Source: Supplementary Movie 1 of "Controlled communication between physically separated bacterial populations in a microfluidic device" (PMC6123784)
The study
The authors build a PDMS microfluidic chip in which two E. coli populations grow in one trapping chamber, divided by rows of pillars with cellulose nanofibrils packed between them. They test whether the populations can be kept apart and linked by a small diffusible signal, the quorum-sensing molecule AHL.

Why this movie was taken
It is the arabinose-induction experiment in a filter-divided trap. Right: sender cells, in which an arabinose-inducible promoter drives CFP (cyan) and LuxI, the enzyme that makes AHL. Left: receiver cells, which constitutively express LuxR and carry GFP (green) under control of LuxR with AHL. The paper states that arabinose was added after 3 h of growth in the chambers. One panel: phase contrast merged with fluorescence, 20x, 37 °C, medium flowing in the main channel on each side. The two columns of dark circles are the pillars. The printed clock, apparently hours:minutes, runs from 00:00 to 29:26. The methods give one image every 6 min, but the file's spacing may differ. No scale bar in the frames shown.

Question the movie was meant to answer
How do growth, position and fluorescence of the cells on each side of the filter change over time?

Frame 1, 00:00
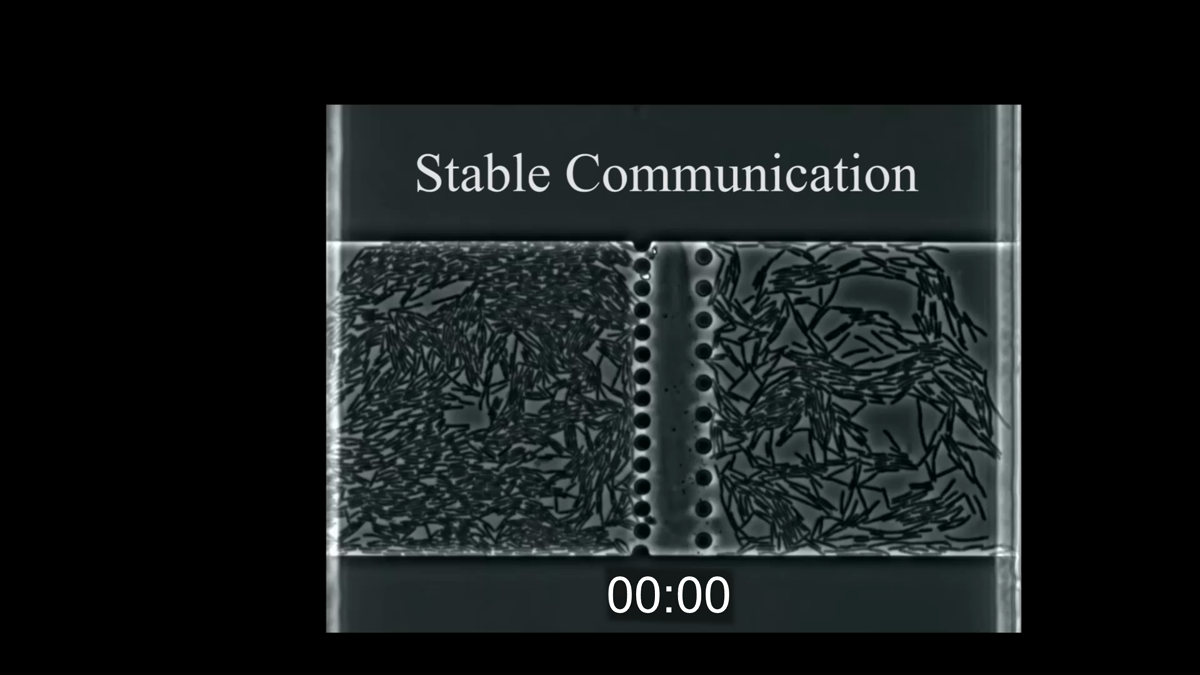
Two engineered E. coli populations share one shallow trap and are meant to be linked by a single molecule. In the senders, arabinose should activate the promoter driving CFP and LuxI; LuxI makes AHL, small and membrane-permeant enough to diffuse through the nanofibril filter. In the receivers, AHL should bind the constitutively made LuxR, and the complex should turn on GFP. CFP therefore reports sender induction, and GFP reports that the signal has arrived and been read. Flow in the main channels feeds the cells and carries away AHL and overflowing cells, so GFP depends on production outpacing loss.

At clock zero both circuits look off: neither population shows evident CFP or GFP, as expected without inducer, though the frame cannot say when arabinose enters relative to this clock. The receivers nearly fill their side as a tight layer with few gaps. The senders are sparser, in side-by-side bundles around open spaces, and many look longer than the receivers, perhaps from a difference in strain, plasmid burden or growth state. Their side still has room to fill by growth and division. The strip between the pillar rows holds only small specks and no recognisable rods, so the filter is keeping the populations apart so far.

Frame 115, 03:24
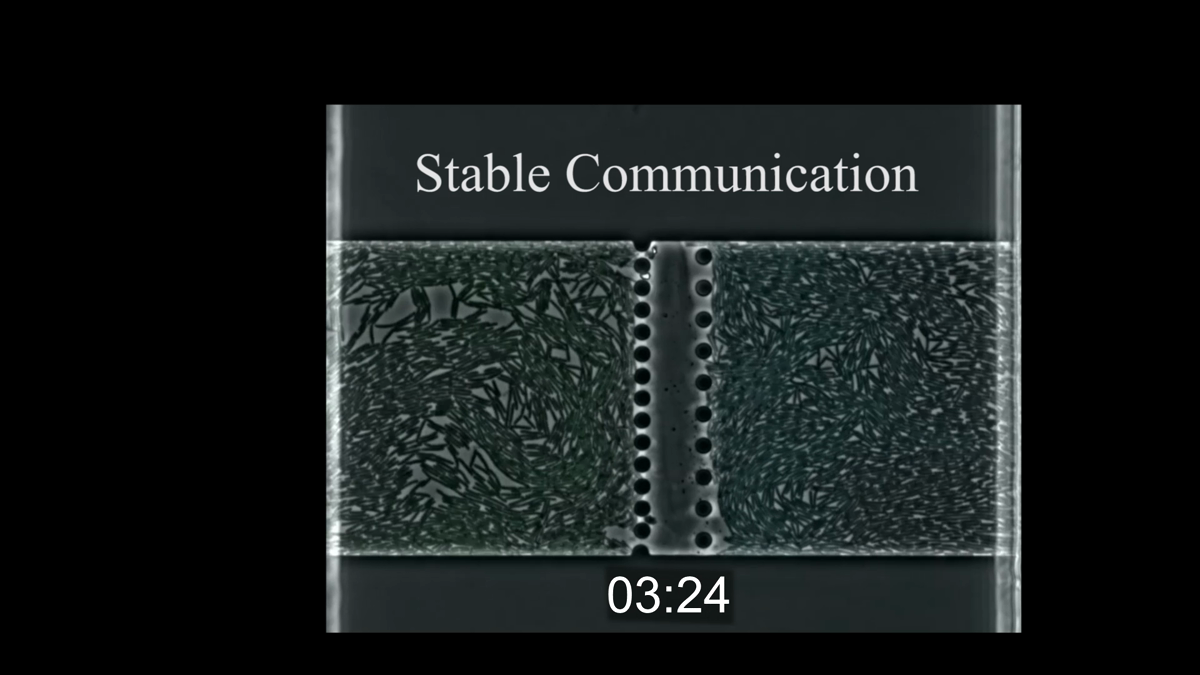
Both halves of the circuit have begun to report. The senders grew and divided until rods packed their open spaces, with overflow probably leaving into the channel. They now show faint CFP, strongest on the filter side, so the arabinose promoter is probably active. Faint GFP also appears in the receivers, mainly nearer the filter, and was just detectable before CFP was evident. That order need not mean the signal came first: each LuxI enzyme can make many AHL molecules, CFP may cross the display threshold later, or uninduced senders may leak some LuxI.

Receivers near the filter are closest to the AHL source and farthest from washout, although central illumination could exaggerate both gradients. Receiver packing has meanwhile loosened, with gaps reopening, perhaps because outflow exceeded growth. No rods are evident in the filter strip, favouring diffusion over mixing.

The clock's last digits seem to roll over at 30, suggesting a seconds:frames timecode; induction delays should not be read as hours.

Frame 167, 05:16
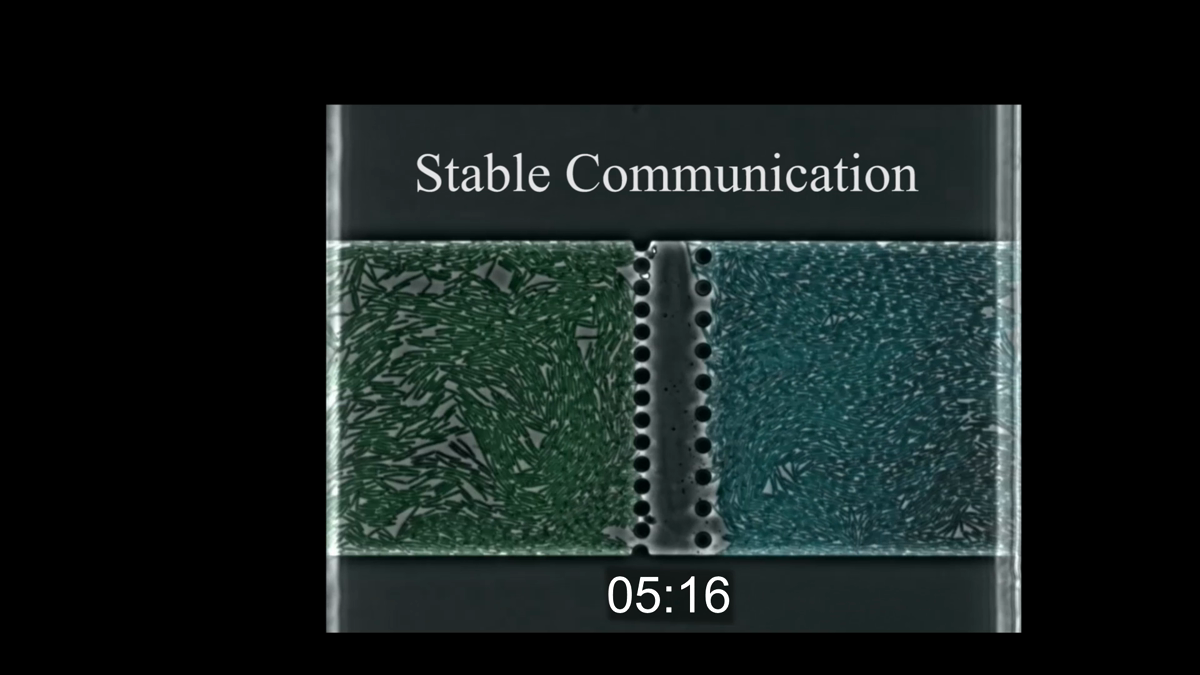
Both circuits are now strongly on. Senders accumulate CFP across most of their side, and receivers raise GFP almost to the channel edge, so AHL probably exceeds the LuxR response threshold well beyond the filter. Growth-driven movement of already induced cells would also spread the signal outward.

Sender CFP advances unevenly: a low-CFP patch persists in one channel-side corner, then shrinks as brighter neighbours extend toward it. Because fresh inducer should reach this edge readily, arabinose shortage is an unlikely cause. A late-inducing lineage, faster dilution by growth or dim illumination are possible. One long, filament-like cell slides toward the channel and disappears, consistent with overflow.

Receivers circulate as they grow, opening a large void and then filling it again, so that loosening was temporary. A few rods beside the remaining gap stay GFP-poor among bright neighbours, suggesting cell-to-cell differences in response, perhaps plasmid loss. Receivers now look longer than the tightly packed senders, so the earlier length difference was not fixed by strain. The filter still shows no rods.

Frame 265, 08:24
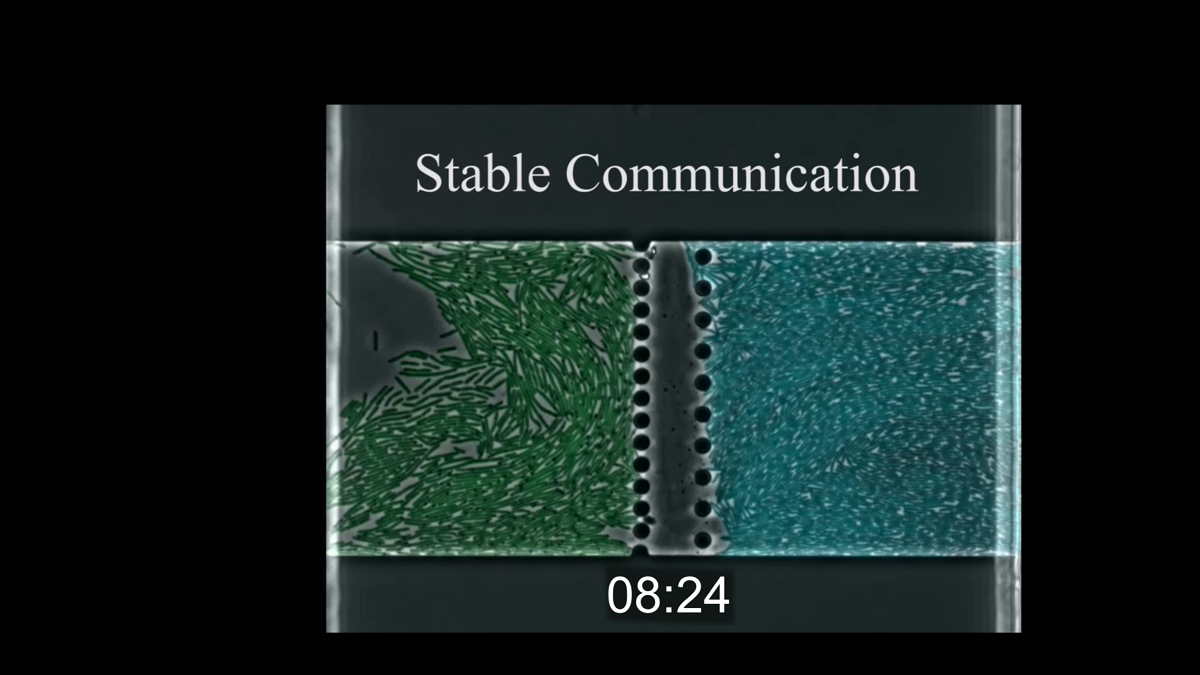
Both circuits keep strengthening: GFP and CFP rise in cells that are still growing and shedding, so synthesis probably outpaces dilution by division. The slow sender corner climbs from about a quarter of the filter-side CFP at 04:26 to about four-fifths, favouring delayed induction there over permanent loss of the construct. A somewhat dimmer patch remains just above it.

Receivers are brightest toward the filter and duller near the channel, consistent with AHL falling with distance and washout. A lone rod in the newest void looks nearly GFP-free, though it lacks glow from neighbours. Small dark round spots now dot the filter-side receivers but hardly the senders, perhaps protein aggregates or rods squeezed upright.

Growth does not explain every move. At 06:22, within one image, receivers are rearranged almost completely and peel from the upper filter corner, while senders lose cells at their upper channel corner. Disturbance on both sides at once suggests a shared flow or pressure pulse. Receivers then lose cells from the channel edge in bursts: voids open and refill at different places before a large one clears the upper corner. Poor cohesion among these long rods could release groups faster than growth replaces them. Senders stay packed.

Most of the filter remains free of rods, but a thin CFP-positive sliver behind the uppermost sender-side pillars may mean senders are wedging into its margin.

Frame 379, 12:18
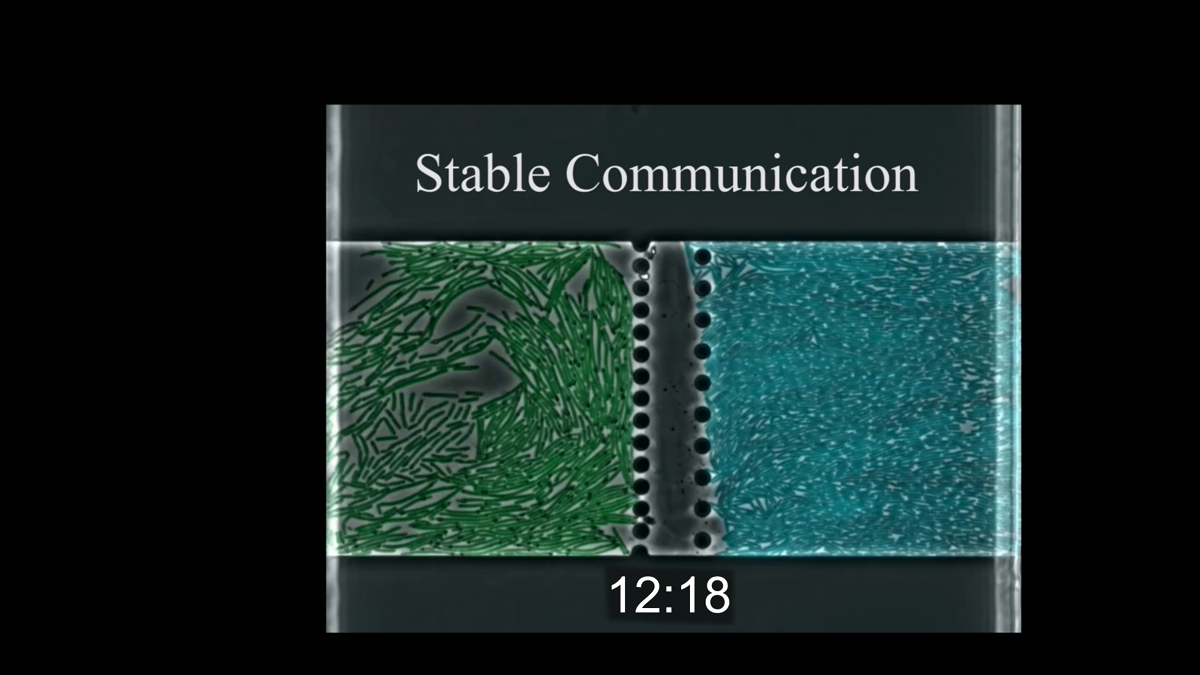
Both circuits stay on: CFP climbs until about 11:22 and then levels off, and GFP rises slightly, so AHL supply is apparently keeping pace with washout and dilution. The dim sender patch near the lower channel edge persists until about 10:12 and blends into its neighbours by 11:22, as expected if brighter cells replaced it or it induced late. By 12:18 an especially bright patch stands nearby, perhaps a high-expressing lineage.

One image at 10:00 catches both populations disturbed together. Receivers jump toward their own channel and peel away from the upper filter corner, while the senders' usual outward drift drops to less than half and their upper channel corner stays open. The receivers' jump is too large for growth over one image, so a flow or pressure pulse through the porous filter probably pushed both layers toward the receiver channel. Dense sender growth soon reseals its corner, and receivers close theirs more slowly.

Receivers otherwise form curved, aligned bands around a loose core. Many rods in the core look shorter and GFP-poor, meeting bright, longer neighbours abruptly. So sharp a boundary is hard to explain by AHL diffusion and better fits a lineage with weak or lost GFP construct, although sparse packing exaggerates the dimness. The sender sliver has not advanced, and the filter remains largely rod-free.

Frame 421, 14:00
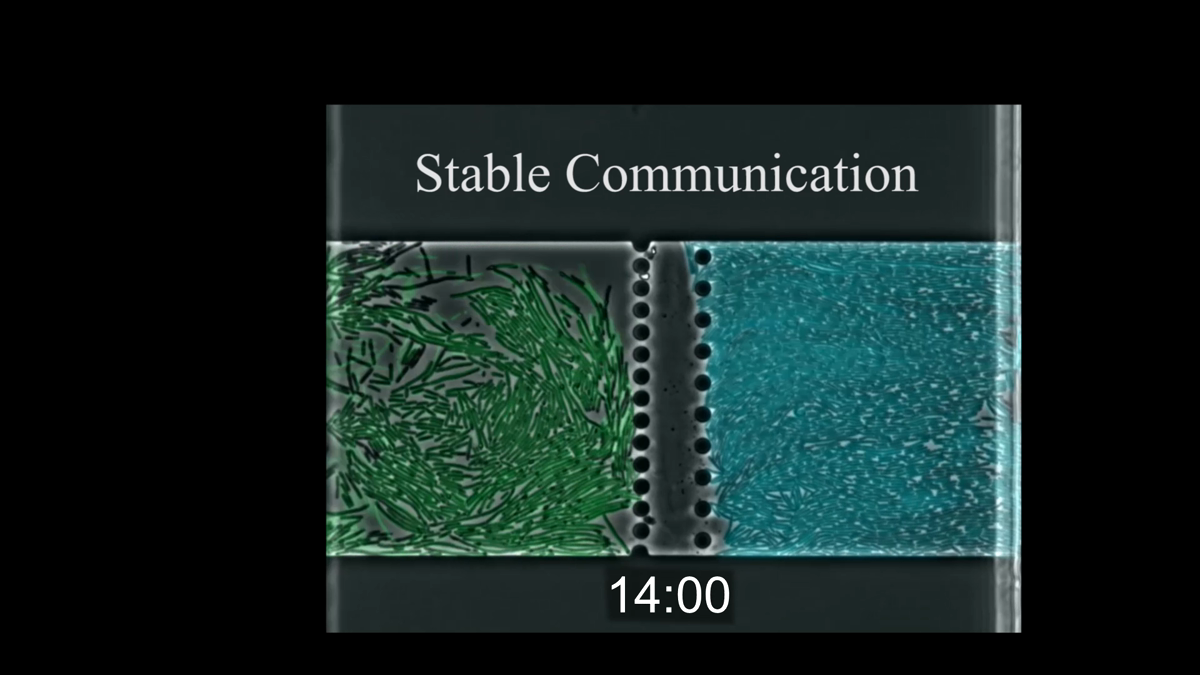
The receiver layer first rebuilds itself and is then torn loose, while signalling stays on. Growth narrows most of the voids until about 13:22, with elongated receivers bridging the gaps and the short-rod core packing more tightly. By 14:00 the layer has abruptly pulled away from the upper wall and upper filter corner, while rods crowd the channel-side corner. Growth is unlikely to move cells that fast; a flow or pressure pulse, acting on poorly anchored cells, is more plausible.

Many displaced rods appear to lack GFP, but nearby GFP streaks have no matching rods: the cells probably moved between the phase and fluorescence exposures, so this is not evidence of reporter loss. The core rods also look greener and blend more with their neighbours, weakening my lost-construct explanation and favouring low expression or little neighbouring glow.

Senders remain dense and CFP-positive despite small channel-edge gaps. Even this disturbance puts no recognisable rods across the filter.

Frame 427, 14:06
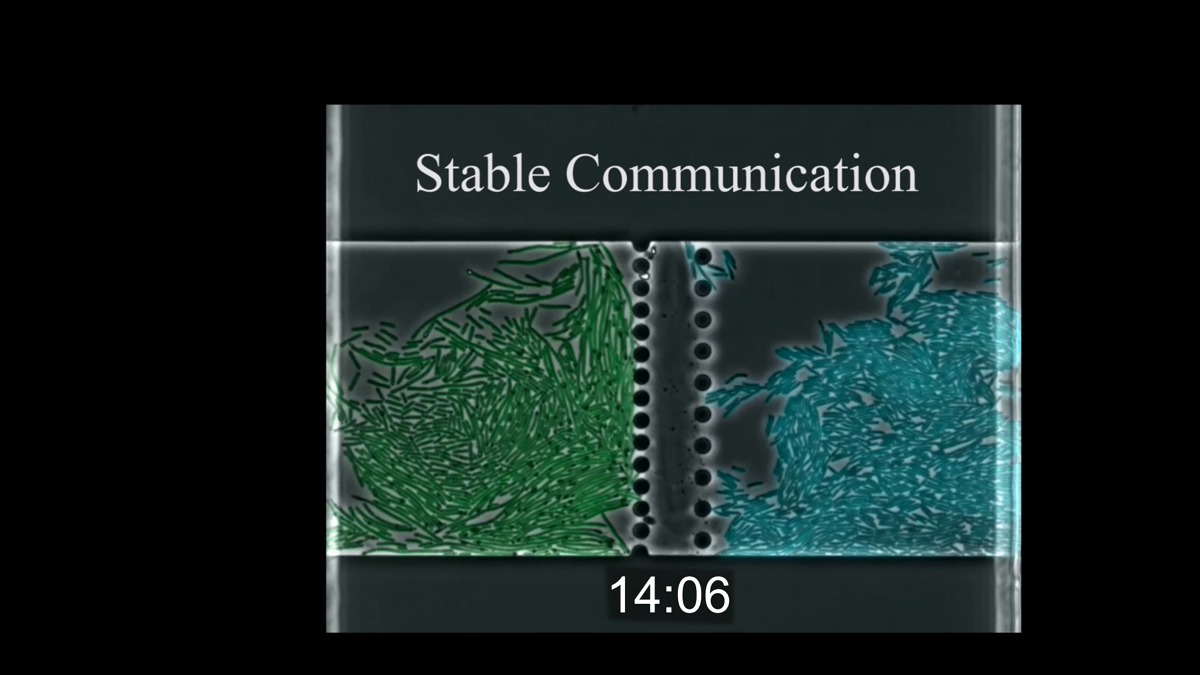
Both populations are abruptly shifted toward the sender channel, while their reporters stay on. Senders tear away from most of the upper filter and leave a large void, their remaining layer breaking into tilted rafts. Receivers reoccupy the upper filter corner, pack against the pillars and empty their upper channel corner. That shared direction suggests a pressure pulse driving fluid through the porous filter, holding receivers back but pushing senders off. The whole displacement falls between two successive images, over which ordinary growth had been carrying senders only about a quarter of the spacing between their pillars.

GFP again matches the receiver rods, supporting movement between exposures at 14:00. Existing CFP and GFP should outlast the shock, but losing senders beside the filter probably lowers local AHL supply, an effect GFP would show only later. A few CFP-positive rods remain at the uppermost sender pillars, but none appear farther into the filter.

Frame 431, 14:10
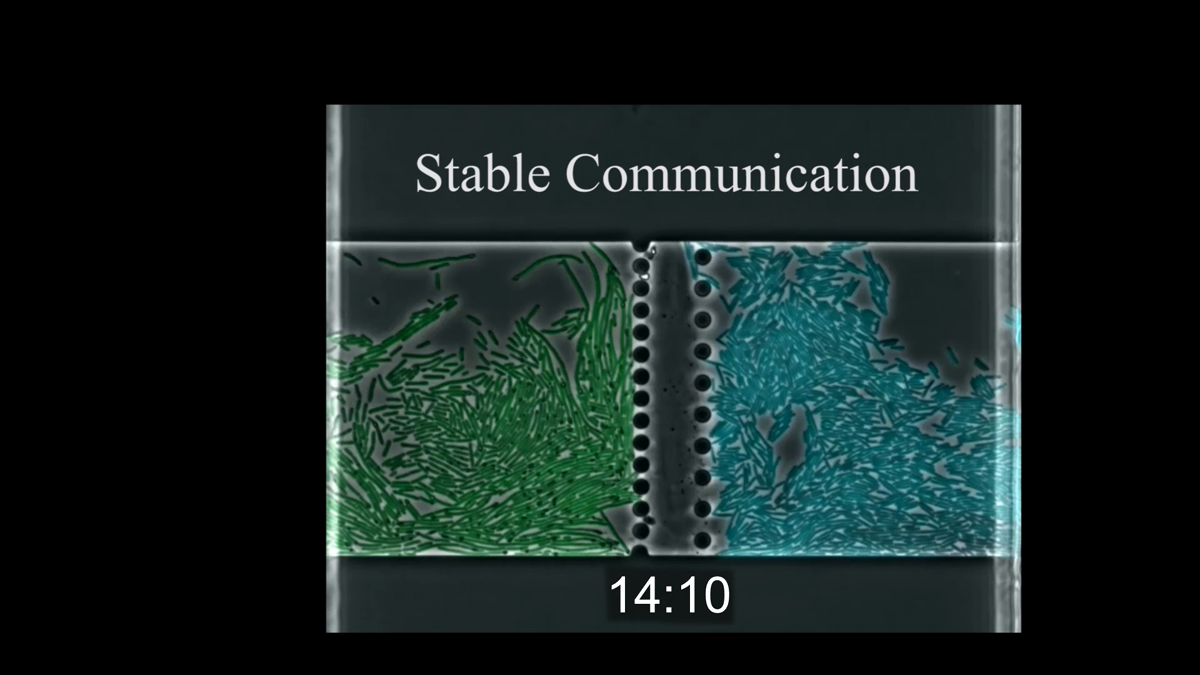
The pressure disturbance appears to have reversed. Senders swing back against the filter as a largely intact, CFP-positive sheet, closing most of the void there and opening a new one at their upper channel corner. Because one void fills as the other opens, this is transport, not growth. Receivers follow more weakly: a raft and loose rods shift toward their own channel, and the layer thins again near the upper filter corner. That shared direction, opposite to the last, favours rocking flow through the porous filter, probably from unequal pressures in the two channels.

The AHL source is therefore beside the receivers again, so the supply drop I expected should be brief. GFP shows no clear change, although existing GFP would mask a short lapse. No rods have crossed the filter.

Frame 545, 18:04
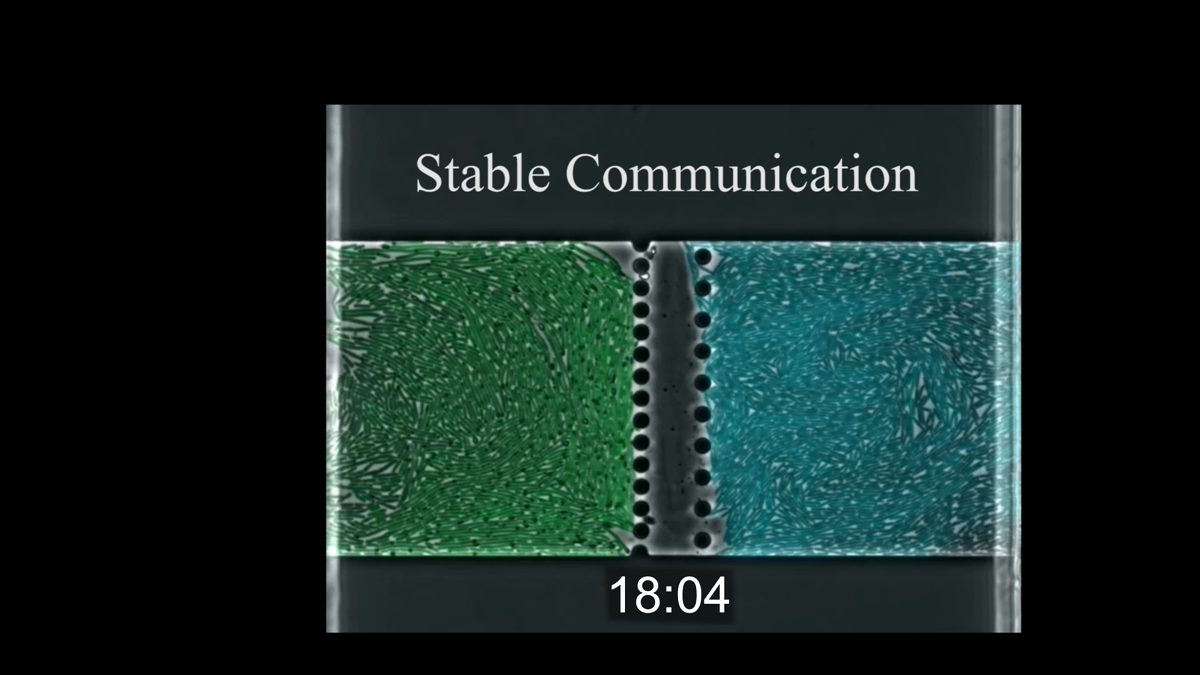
Growth rebuilds both colonies after the pressure disturbance, and the communication link survives. Senders close their channel-side void first, while receivers regain a nearly full layer only by 18:04; their persistently loose upper layer gave them fewer cells to regrow from and retain.

CFP is not uniformly sustained. As the senders refill, CFP-poor cells spread along the channel side from its lower corner, then retreat to that corner. Because brighter filter-side cells stream outward and carry a swirl of aligned rods toward the channel, a low-expressing lineage was probably displaced and washed out, though reinduction is possible. In other E. coli work, arabinose uptake can be all-or-none, which could produce such a patchwork.

Receiver GFP now grades fairly smoothly from bright at the filter to dimmer at the channel, favouring an AHL gradient over my earlier lost-construct explanation. A pale, GFP-poor filament amid bright receivers may be a dead cell. CFP still edges the uppermost sender pillars, but the middle of the filter holds no evident rods.

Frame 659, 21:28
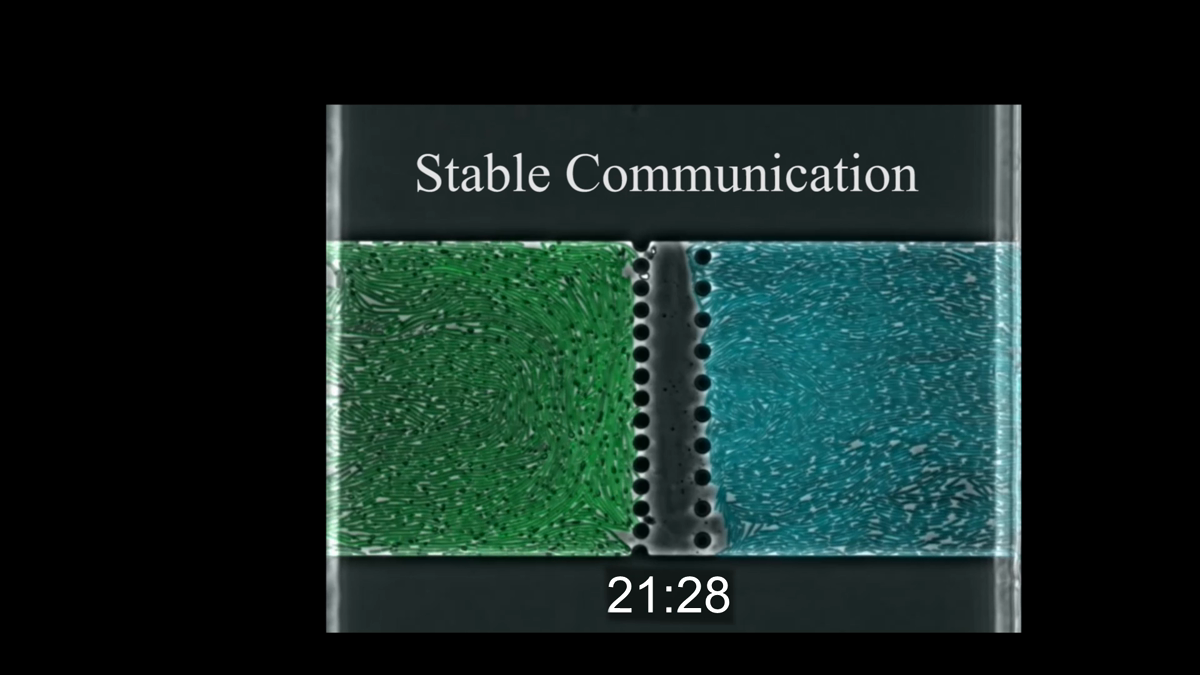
The two colonies now turn over continuously: growth near the filter pushes cells outward and the channels carry off the excess. CFP has levelled off, while GFP is still creeping up and stays brightest beside the filter, consistent with sustained AHL supply. Senders travel about twice as far per image as receivers, and their conveyor shows best in successive pockets of misaligned rods that drift channelward; one leaves by about 21:10 while another nears the edge. Dark spots among the receivers drift outward with the layer, so they are carried with the cells rather than being marks on the chamber.

Some losses are abrupt. After a channel-side void at 18:24, one image at 19:10 finds a larger void in the senders' lower channel corner and receivers peeled from the upper filter. Both gaps lie on the side facing the sender channel, so a smaller pulse toward the receiver channel, like that at 14:10, is likely. Senders refill by 20:00, and receivers regrow into curved bands that fill their corner by 21:28.

Because the senders' lower channel corner is emptied, resealed by cells from inside and then looks CFP-poor again, I now doubt that a displaced low-CFP lineage explains it. Faster growth-driven dilution near fresh medium, or dim illumination, fits better. No rods are evident in the middle of the filter.

The clock matches a 30-per-second frame count, supporting playback time rather than hours.

